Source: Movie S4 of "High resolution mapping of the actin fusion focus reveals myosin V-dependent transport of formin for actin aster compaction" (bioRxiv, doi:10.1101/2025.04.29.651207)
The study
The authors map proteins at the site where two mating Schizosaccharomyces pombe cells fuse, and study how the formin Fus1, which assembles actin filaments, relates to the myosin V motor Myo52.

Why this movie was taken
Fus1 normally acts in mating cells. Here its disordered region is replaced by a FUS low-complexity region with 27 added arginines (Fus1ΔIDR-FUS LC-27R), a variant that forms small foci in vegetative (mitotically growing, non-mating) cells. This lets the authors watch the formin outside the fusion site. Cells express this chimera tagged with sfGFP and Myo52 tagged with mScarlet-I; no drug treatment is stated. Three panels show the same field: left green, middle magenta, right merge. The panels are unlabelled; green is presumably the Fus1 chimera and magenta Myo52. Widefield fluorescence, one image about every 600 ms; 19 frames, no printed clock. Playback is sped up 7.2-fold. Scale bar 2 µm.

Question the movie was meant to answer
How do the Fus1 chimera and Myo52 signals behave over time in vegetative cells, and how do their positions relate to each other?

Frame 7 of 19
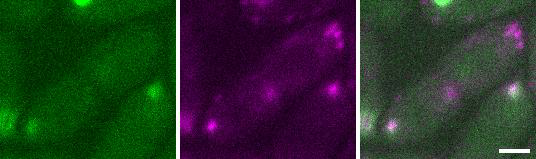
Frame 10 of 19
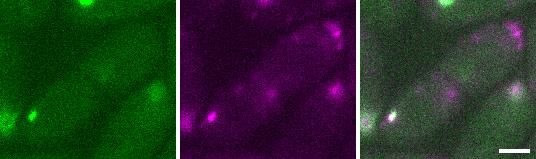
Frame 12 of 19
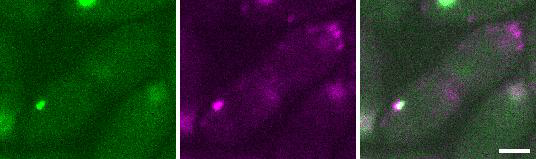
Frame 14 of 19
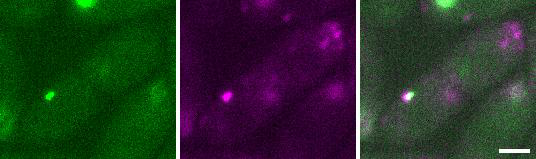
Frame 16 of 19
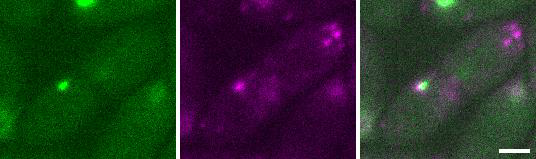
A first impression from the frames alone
A whole formin focus leaves the pole and runs with Myo52 to the division site. Seen: the chimera focus and its Myo52 cluster leave the outer pole and follow one side of the daughter for about 4 µm. They stay paired without reversing and stop beside the septum. Known: formins usually work from an anchored site, and Myo52 walks toward barbed ends. Inference: the formin cluster behaves as cargo. Motors probably bind filaments whose ends the chimera holds while also engaging a separate cable whose barbed ends lie toward the septum. The same mutual capture of formin clusters and motors could draw small foci together into the single fusion focus in mating cells. Cable flow from the pole remains possible, since actin is unlabelled.

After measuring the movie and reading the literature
Formin cluster travels with myosin to division wall
In one dividing cell, a cluster of an engineered actin-building protein leaves the cell end and travels about 4 µm with a motor protein to the division wall, a run the source paper already shows and attributes to transport by the motor.

What is not tested comes first. This movie has no actin label and no motor control, so the cause of this run cannot be tested in it. The evidence for cause is the paper's, from other cells.

What is seen is one run in one septated cell. The formin focus waits at the outer pole, creeps, and from about frame 9 runs along one side of the daughter: 3.76 µm of path for 3.67 µm net, at a mean of 0.70 µm/s, with Myo52 in step. Field drift is under a third of a pixel. The run ends at the corner between side wall and septum, though the stop is seen for only two intervals.

The formin appears to lead the motor. The lead grows with speed, disappears at rest and fits one delay of 0.28 s, half the frame interval. Four of five fitted panels of Movie S5 agree; one shows no lag. Sequential exposure is the likely cause.

In Movie S5, five of six panels could be tracked: four foci moved 2.45-3.41 µm and one shuttled. S7, S9 and S10 show formin movement or convergence by eye only. All are chosen examples.

Transport by Myo52 is the best reading. Flow of the cable would move the focus the same way, as it does For3 dots (PMC2605553), but the run is faster than usual flow; the early creep is not. The speed is below the 1.2 µm/s reported for Myo52 cargo (PMC3386988).

The paper reports it. Movie S4 is the cell in Fig 5A, with a kymograph of this run. Latrunculin abolishes such runs and Myo52 depletion cuts them, but some remain, and the authors allow that actin assembly may drive those. Their FH2 mutant also loses Myo52, so it does not separate the two. Fig 7 proposes that myosin-borne formin is gathered along filaments made by other formins, close to the first reader's focusing idea. One detail differs: the first reader attached motors through filaments the formin holds, whereas Myo52 co-immunoprecipitates with a Fus1 fragment lacking the actin-assembly domains, favouring direct binding. Hence the interpretation is partly supported.

Two points are not in the text. It gives no speeds and no septum. And the one run on a labelled cable, Movie S6, covers about 8.5 µm in 3 s, near 2.8 µm/s, four times this run. That goes against treating S6 as the same movement with actin marked; a timing or scale error, or a lighter load, could explain it. One dot cannot decide.

The run is real but already reported, so it scores low.

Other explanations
1. Retrograde cable flow from the pole: direction fits, and the creep in frames 4-9 is in the range of flow (about 0.3 µm/s, established knowledge; PMC2605553 says For3 dots passively follow flow). The run is 2-3 times faster. 0.07 for the run; open for the creep. 2. Self-propulsion by the formin's actin assembly: the authors allow it for runs that survive Myo52 depletion, and the FH2 mutant cannot exclude it. 0.08. 3. Drift, rotation or focus change: field drift is at most 0.3 px and the neighbour moves far less than the run. 0.02. 4. Formin physically ahead of motor (a separate question): a lag of about half a frame explains it in 4 of 5 S5 panels and here; one panel does not show it.

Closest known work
Nearest: source preprint 10.1101/2025.04.29.651207 (opened): same cell, same run, same cargo conclusion, with controls; left over are only the speed and the septum end point. PMC9671092 (opened at passages): full-length Fus1 in mitotic cells makes a focus that recruits Myo52 at a pole or division site; no transport of it in the passages read. PMC3386988 (opened at passages): Myo52 carries exocyst along cables at about 1.2 µm/s; different cargo. PMC2605553 (opened at passages): For3 formin dots leave the pole passively with cable flow, not as motor cargo. PMC5021521 (abstract only): myosin V binds the nucleator Spir.

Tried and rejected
Formin leading motor as real order: not favoured, since the offset fits a lag and vanishes at rest, with one S5 panel disagreeing. Slow-then-fast as a switch from flow to motor: unresolved, as the creep is on the curved, out-of-focus pole. Neighbouring focus as a reference: green fits unusable. S5 panel 6: tracker lost green, not counted; panel 4 net distance not computed. S6: first tracking caught the arrowhead; repeated with it masked, and in frames 2-3 the second candidate, matching Fig 5C, was used. S7, S9 and S10 were not tracked.

